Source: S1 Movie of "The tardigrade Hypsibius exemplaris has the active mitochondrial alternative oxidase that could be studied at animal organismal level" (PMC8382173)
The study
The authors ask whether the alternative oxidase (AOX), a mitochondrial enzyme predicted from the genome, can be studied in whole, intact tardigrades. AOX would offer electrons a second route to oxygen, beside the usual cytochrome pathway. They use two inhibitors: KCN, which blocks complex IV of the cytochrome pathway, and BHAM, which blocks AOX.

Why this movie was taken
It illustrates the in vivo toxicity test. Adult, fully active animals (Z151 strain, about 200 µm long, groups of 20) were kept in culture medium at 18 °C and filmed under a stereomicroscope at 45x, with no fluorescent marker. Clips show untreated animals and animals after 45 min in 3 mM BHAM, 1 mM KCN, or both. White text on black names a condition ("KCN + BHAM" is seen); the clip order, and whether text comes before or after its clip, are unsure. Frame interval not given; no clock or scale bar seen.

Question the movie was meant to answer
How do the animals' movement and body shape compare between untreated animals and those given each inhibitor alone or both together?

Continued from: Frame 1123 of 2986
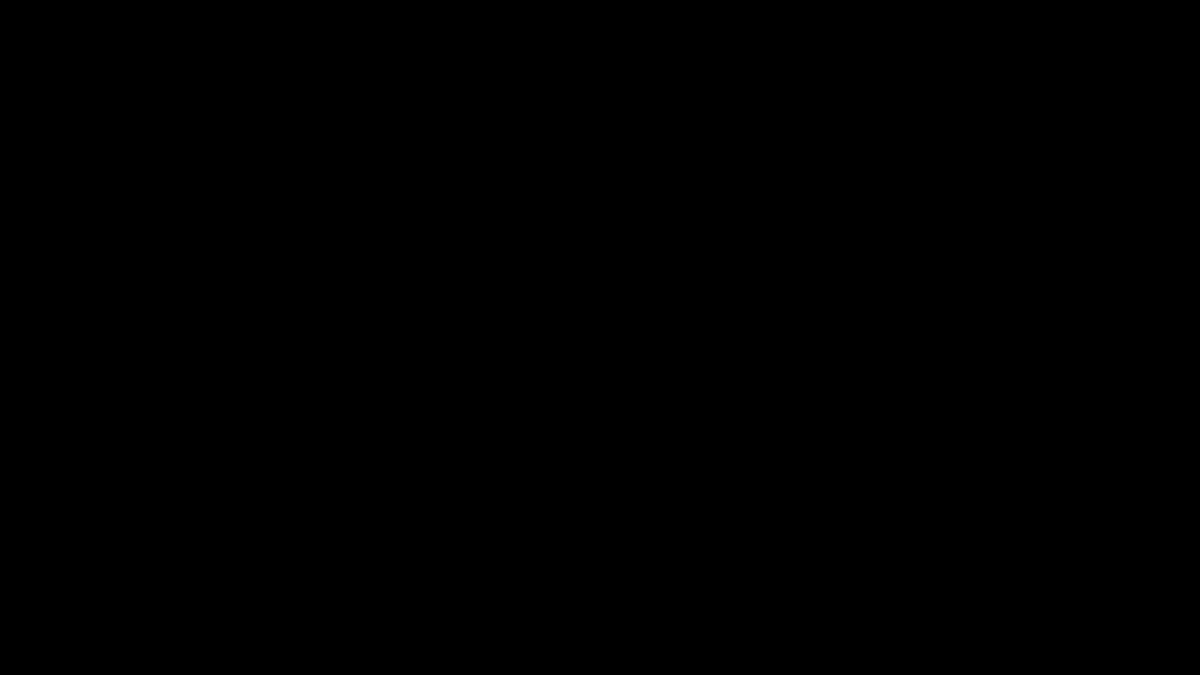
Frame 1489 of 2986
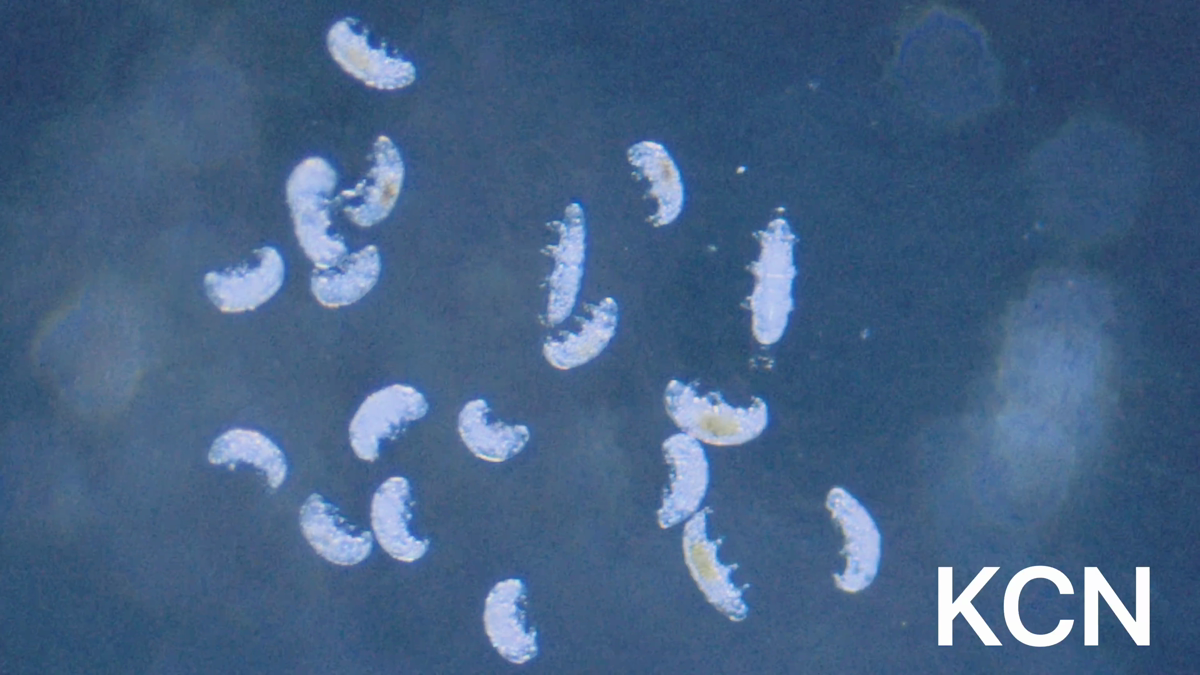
With complex IV blocked by KCN, this new group of about nineteen tardigrades has almost stopped moving. Straight, gently bent and C-shaped animals nearly all hold the same trunk bend and leg positions throughout, with none of the large curling and straightening that controls and a minority of BHAM-treated animals showed. This fits the cytochrome route supplying most of the ATP for movement. Any AOX flow bypasses proton pumping at complexes III and IV, so it might sustain basic upkeep without normal activity.

The block on movement is not complete: late on, one C-shaped animal in the lower left group draws in its tapered lower end, leaving it short and rounded. The straight animal slowly draws in its hind end too, shortening by about 5% and leaving a gap before the bright points behind it, probably the claws of its hind legs. AOX, glycolysis, stored ATP or residual complex IV activity could power this.

Trunks remain full with legs visible, so neither collapse, tun formation nor obvious swelling explains the stillness. Immobility alone does not show death: in other work, H. exemplaris stopped by a short cyanide exposure all recovered in clean medium (PMC13257105).

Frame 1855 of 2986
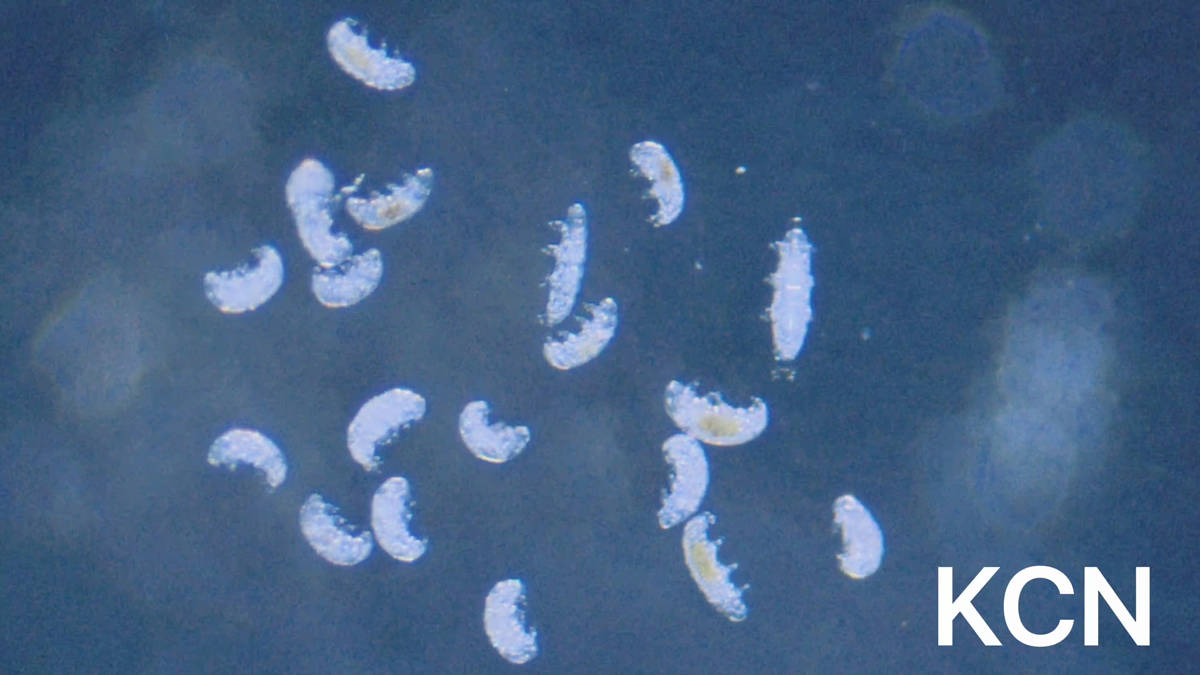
With complex IV blocked by KCN, a few animals still do slow, weak muscle work while about fifteen hold their posture. The animal in the upper left cluster swings its upper end around late in the interval, with its other end staying beside its neighbour, perhaps held by claws. It largely keeps its C-bend, so this is mainly a turn. The lower right animal first straightens slightly, then becomes shorter and rounder, probably by ventral flexion with some rolling. In the lower left group, the animal that had drawn in its end extends it slightly again, so that contraction was reversible.

The straight animal also re-extends its hind end, recovering most of the length it had lost. Its sideways shift, about a sixth of a body length, is different: legs keep their positions and the bright points at both ends ride along, so passive drift is likely, although a nearby particle moves the other way. "Almost stopped" still describes the group, but not every animal. Some ATP therefore remains, from AOX-supported complex I pumping, glycolysis, stores or incomplete inhibition. Adding BHAM should help test the AOX contribution.

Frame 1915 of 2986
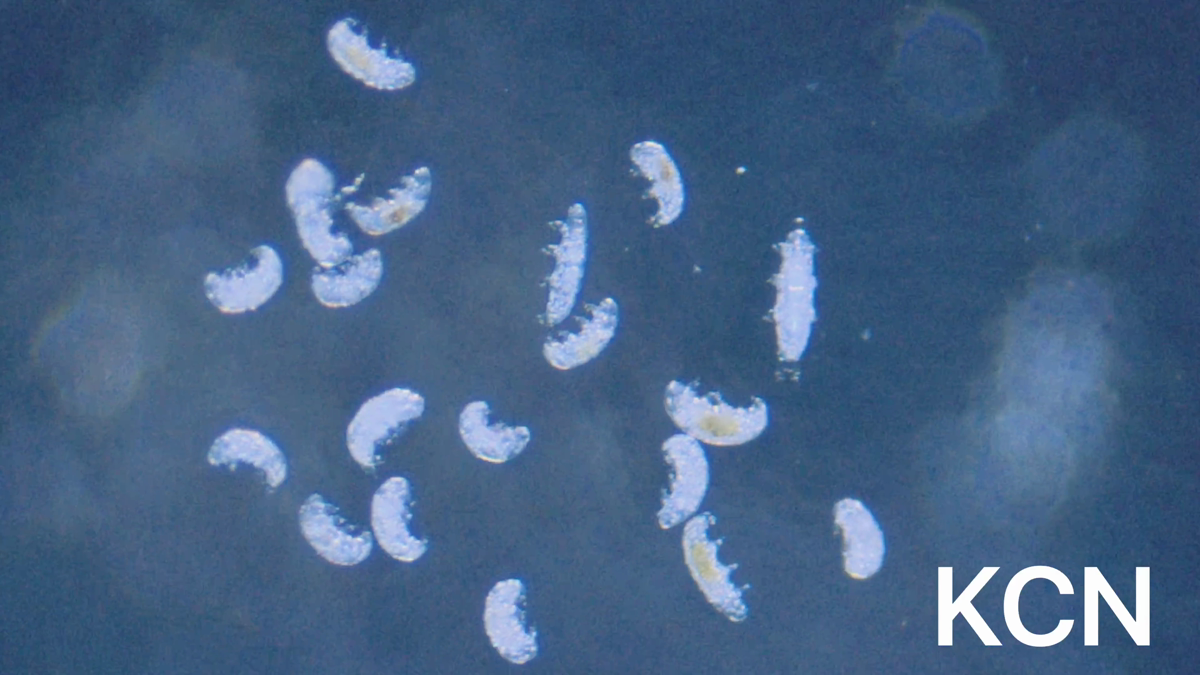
With complex IV blocked by KCN, about fifteen tardigrades hold the same trunk bend and leg positions throughout this interval, while slow remnants of movement continue in the few that moved before. Untreated animals could rebend within six frames, so sixty frames of near-stillness, if playback speed is equal, is more than the usual pause between movements. The lower right animal becomes another 4% or so shorter, and its hind leg looks more tucked in. The animal that turned in the upper left cluster swings slightly back, its dark gut contents shift with it, and a foot or body tip now reaches toward its neighbour. The straight animal shifts slightly with trunk and legs unchanged, which looks like passive drift.

The residual movement is therefore slow and confined to the same few individuals. ATP from AOX-supported complex I pumping, glycolysis or stores may be too scarce for continual cycling, though cyanide could also depress nerve activity. The trunks stay rounded and their bends vary, so the stillness has no single posture, unlike the mostly flexed BHAM group.

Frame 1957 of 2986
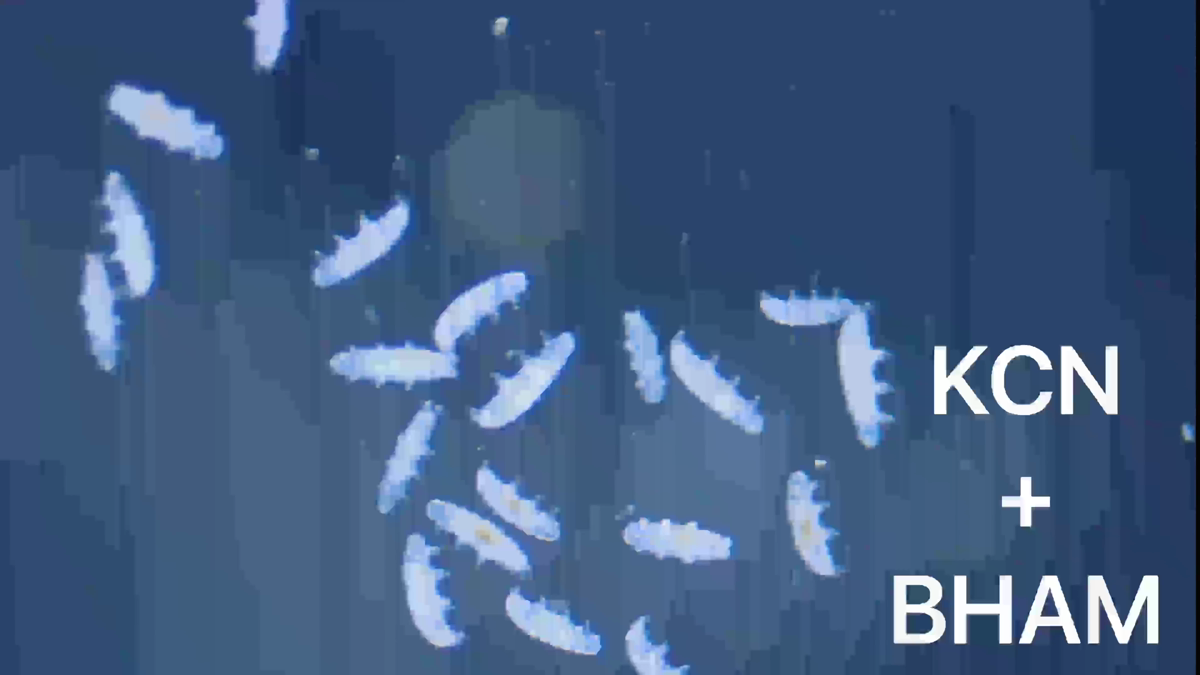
With both routes to oxygen presumably blocked, a new group of about twenty animals lies stretched out: most trunks are straight or gently bowed, legs project along one or both flanks, and none forms the tight C common in the other groups. This compares separate groups; the animals were not seen uncurling.

Losing ventral muscle tone would let body-fluid pressure and cuticle recoil extend the trunk and legs, probably because ATP falls further when BHAM removes the AOX route left under KCN. In other work, oxygen-starved tardigrades stop moving and inflate with all legs protruding, which has been read as loss of osmoregulatory control (PMC10507709). These bodies share the extension and protruding legs but look long and slender rather than clearly swollen, though coarse image quality hides slight swelling.

The shared posture fits AOX supporting residual muscle tone under KCN, but BHAM acting elsewhere together with cyanide could also explain it, and body straightening has been reported in another tardigrade given cyanide alone (PMC13257105). One frame cannot show paralysis, and extension also occurs in controls; the test is whether any of these animals rebend or step.

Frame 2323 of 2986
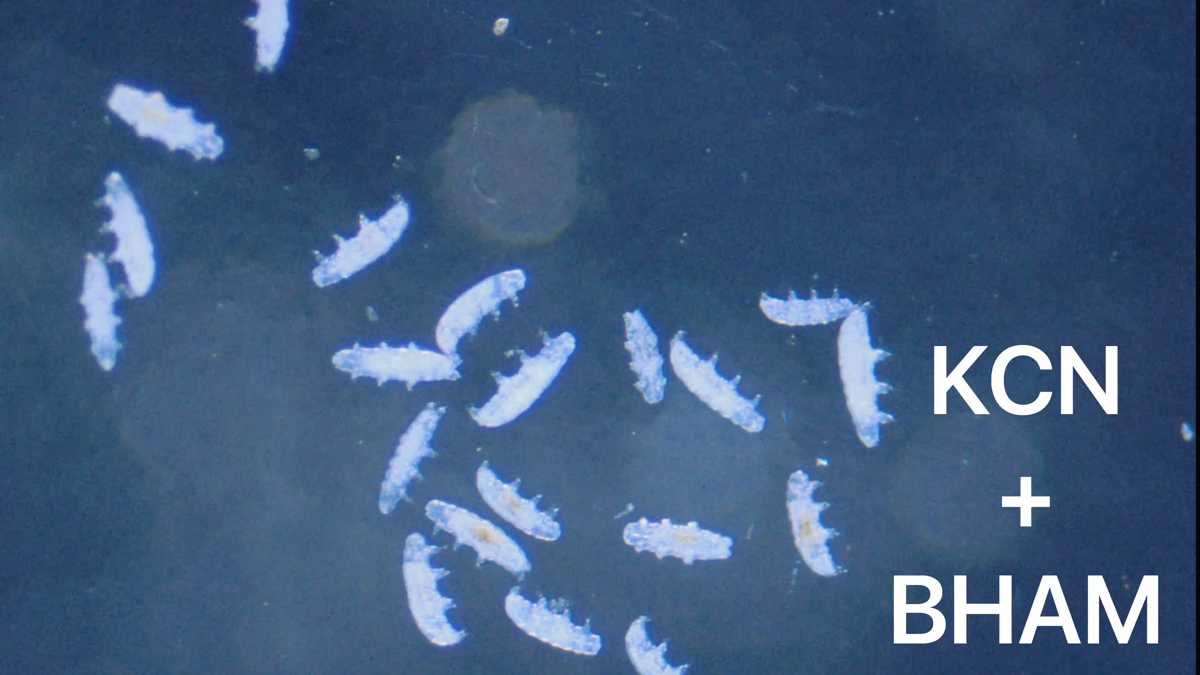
With both routes to oxygen presumably blocked, all twenty tardigrades are motionless: no trunk rebends, no leg steps, and the gut contents stay in place in the few animals where they can be seen. Under KCN alone, about four of nineteen animals still turned, shortened or drew in an end, assuming equal playback speed. Adding BHAM therefore coincides with loss of that residual movement, as expected if AOX had kept complex I pumping protons and yielding some ATP. Glycolysis and stores may persist, but evidently do not support visible movement here.

The stillness strengthens the case that the extended posture is a held state rather than a phase of curling. Full trunks and outstretched legs suggest that muscles have lost tone while turgor and cuticle recoil set the shape; rigor from ATP depletion in an extended pose is also possible. Trunks are no wider than in the other groups, if magnification is equal, so there is no gross swelling. BHAM alone also stilled most animals, so two separate effects that simply add up remain possible, and immobility does not prove death.

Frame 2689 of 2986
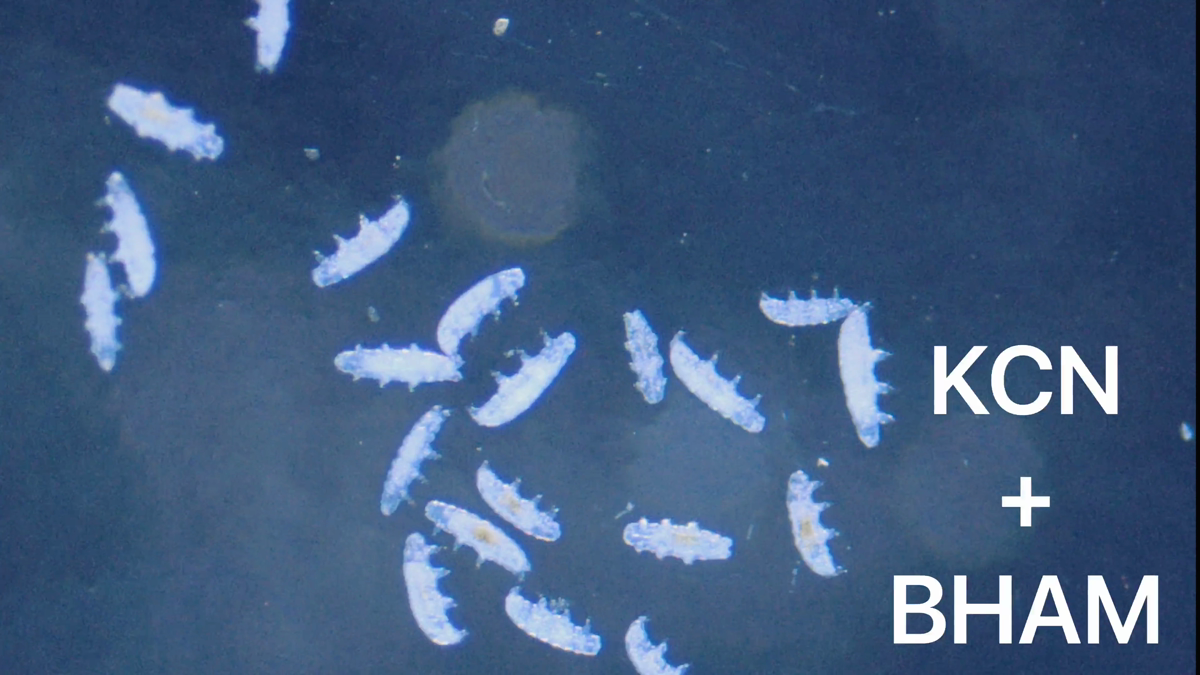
With both routes to oxygen presumably blocked, the twenty tardigrades remain immobile: trunks keep the same gentle bends, legs stay outstretched, and dark gut contents stay in place where they can be seen. Two neighbours in the central group, the horizontal animal and the slender one below it, creep in the same direction without rebending or stepping; the slender one moves by only about 2% of its length, so this is probably passive drift.

Under KCN alone, weak movements came in rare bouts, but a few animals showed one over each of two comparably long intervals. The absence of any bout over two successive intervals here makes missed activity a less likely explanation, and fits loss of the small ATP supply that AOX may have supported. A combined effect of the inhibitors on nerve or muscle remains possible.

The bodies neither slump nor visibly swell, so the cuticle still holds fluid under pressure. That does not show that the cells are alive; recovery after washing out the inhibitors would be needed to separate reversible paralysis from death.

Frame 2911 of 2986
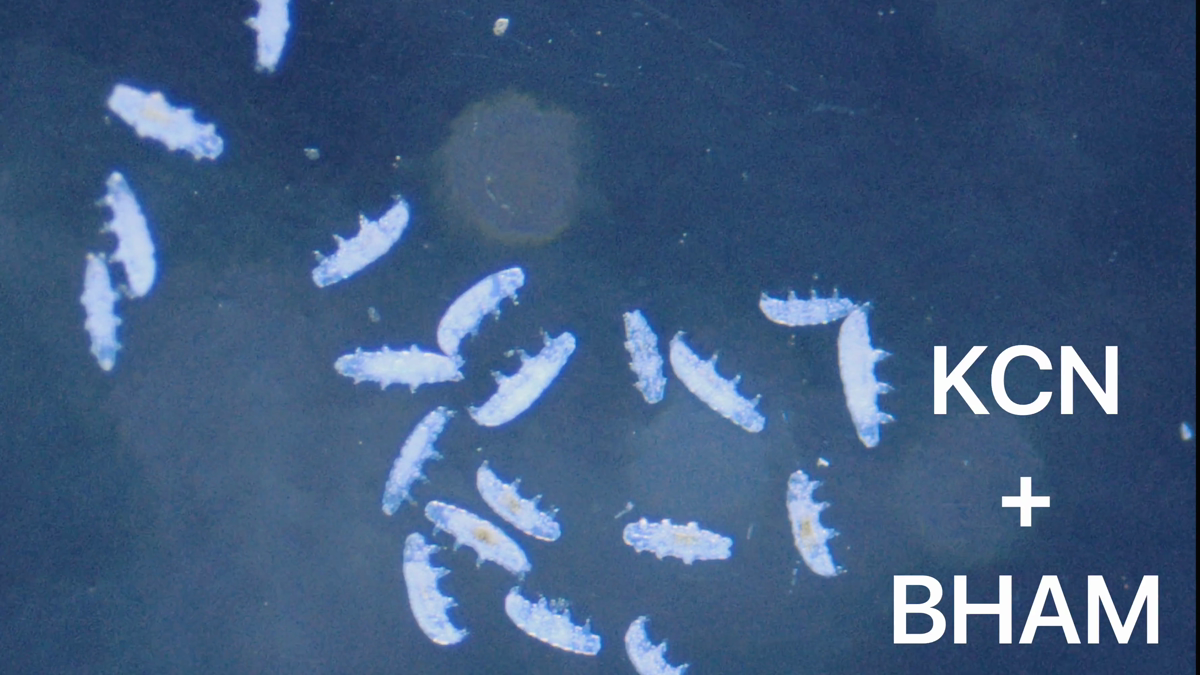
The tardigrades given both inhibitors stay immobile to near the end of their clip: no trunk rebends and no leg steps in any of the twenty animals, two of which are partly out of view. This third still interval makes long pauses between weak bouts still less likely.

Across the groups, every control curled and straightened, while under BHAM about nine of twenty still moved, some only a leg, and the rest held their curls. Under KCN about four of nineteen moved, slowly and weakly, with mixed bends; with both inhibitors, movement is gone and bodies lie extended, spanning about 3.3 trunk widths against 2.4 to 2.5 under KCN and 1.8 to 1.9 under BHAM. The cytochrome route clearly matters most for movement, and AOX, by keeping complex I pumping when complex IV is blocked, may support the small remainder.

That second step is not secure. If the two inhibitors stilled animals independently, fewer than two of twenty would be expected to move under both, so seeing none does not require a shared respiratory cause. Oxygen-consumption measurements would test the respiratory explanation more directly, since posture and movement also depend on nerve and muscle.

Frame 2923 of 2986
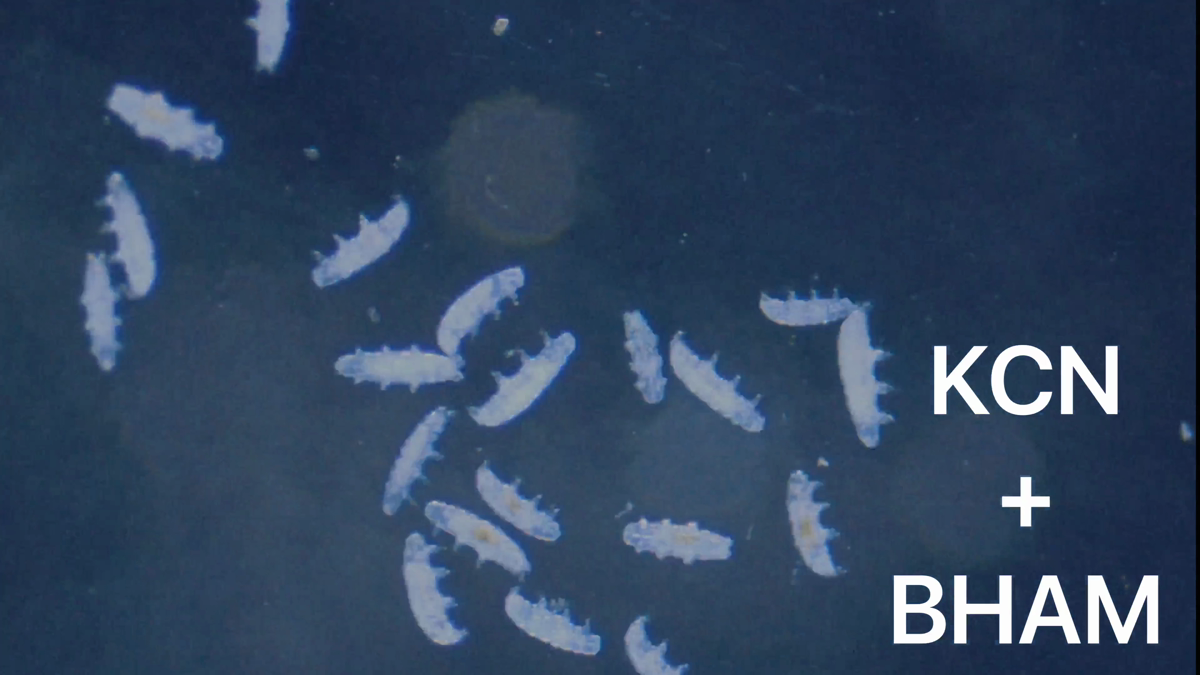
The tardigrades given both inhibitors show no visible muscle work as their clip ends: every trunk keeps its gentle bend and the outstretched legs stay in place. The animals dim together with their surroundings because the video is fading out, so this is not a change in their tissues.

Some untreated animals rebent within six frames, but twelve still frames add little to the three longer still intervals. The final state remains paralysis with body shape preserved, probably because fluid pressure and cuticle hold the trunk and legs out without active bending. This fits loss of AOX-supported ATP on top of the complex IV block, with summed toxicity still possible.

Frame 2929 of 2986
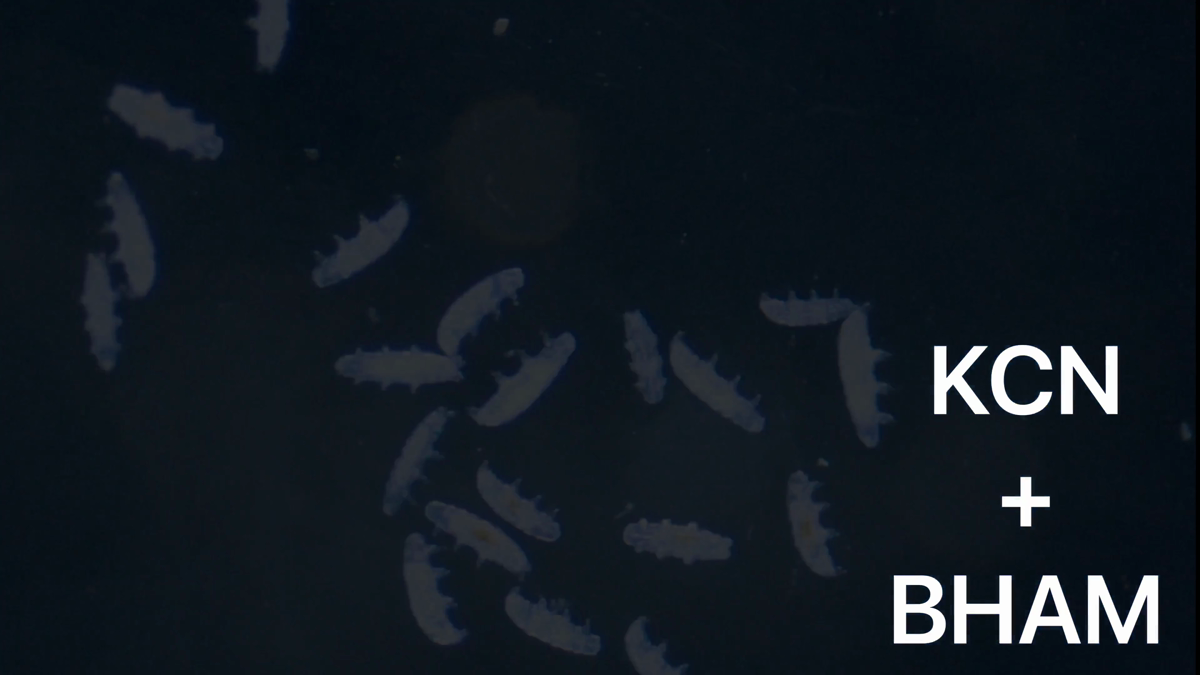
The tardigrades given both inhibitors do not visibly change: trunks keep their bends and legs stay outstretched as the video fade-out darkens the whole scene, so the dimming says nothing about their tissues. Six frames were enough for some untreated animals to rebend, but so short and dim an interval adds little to the long still ones already seen.

The last visible state is therefore extended, full-bodied immobility, consistent with ATP too scarce for muscle work once complex IV and, presumably, AOX are blocked. Legs projecting from rounded trunks suggest that the cuticle still contains fluid under pressure, but whether the muscles are slack or locked in rigor cannot be told without touching the animals or washing out the inhibitors.

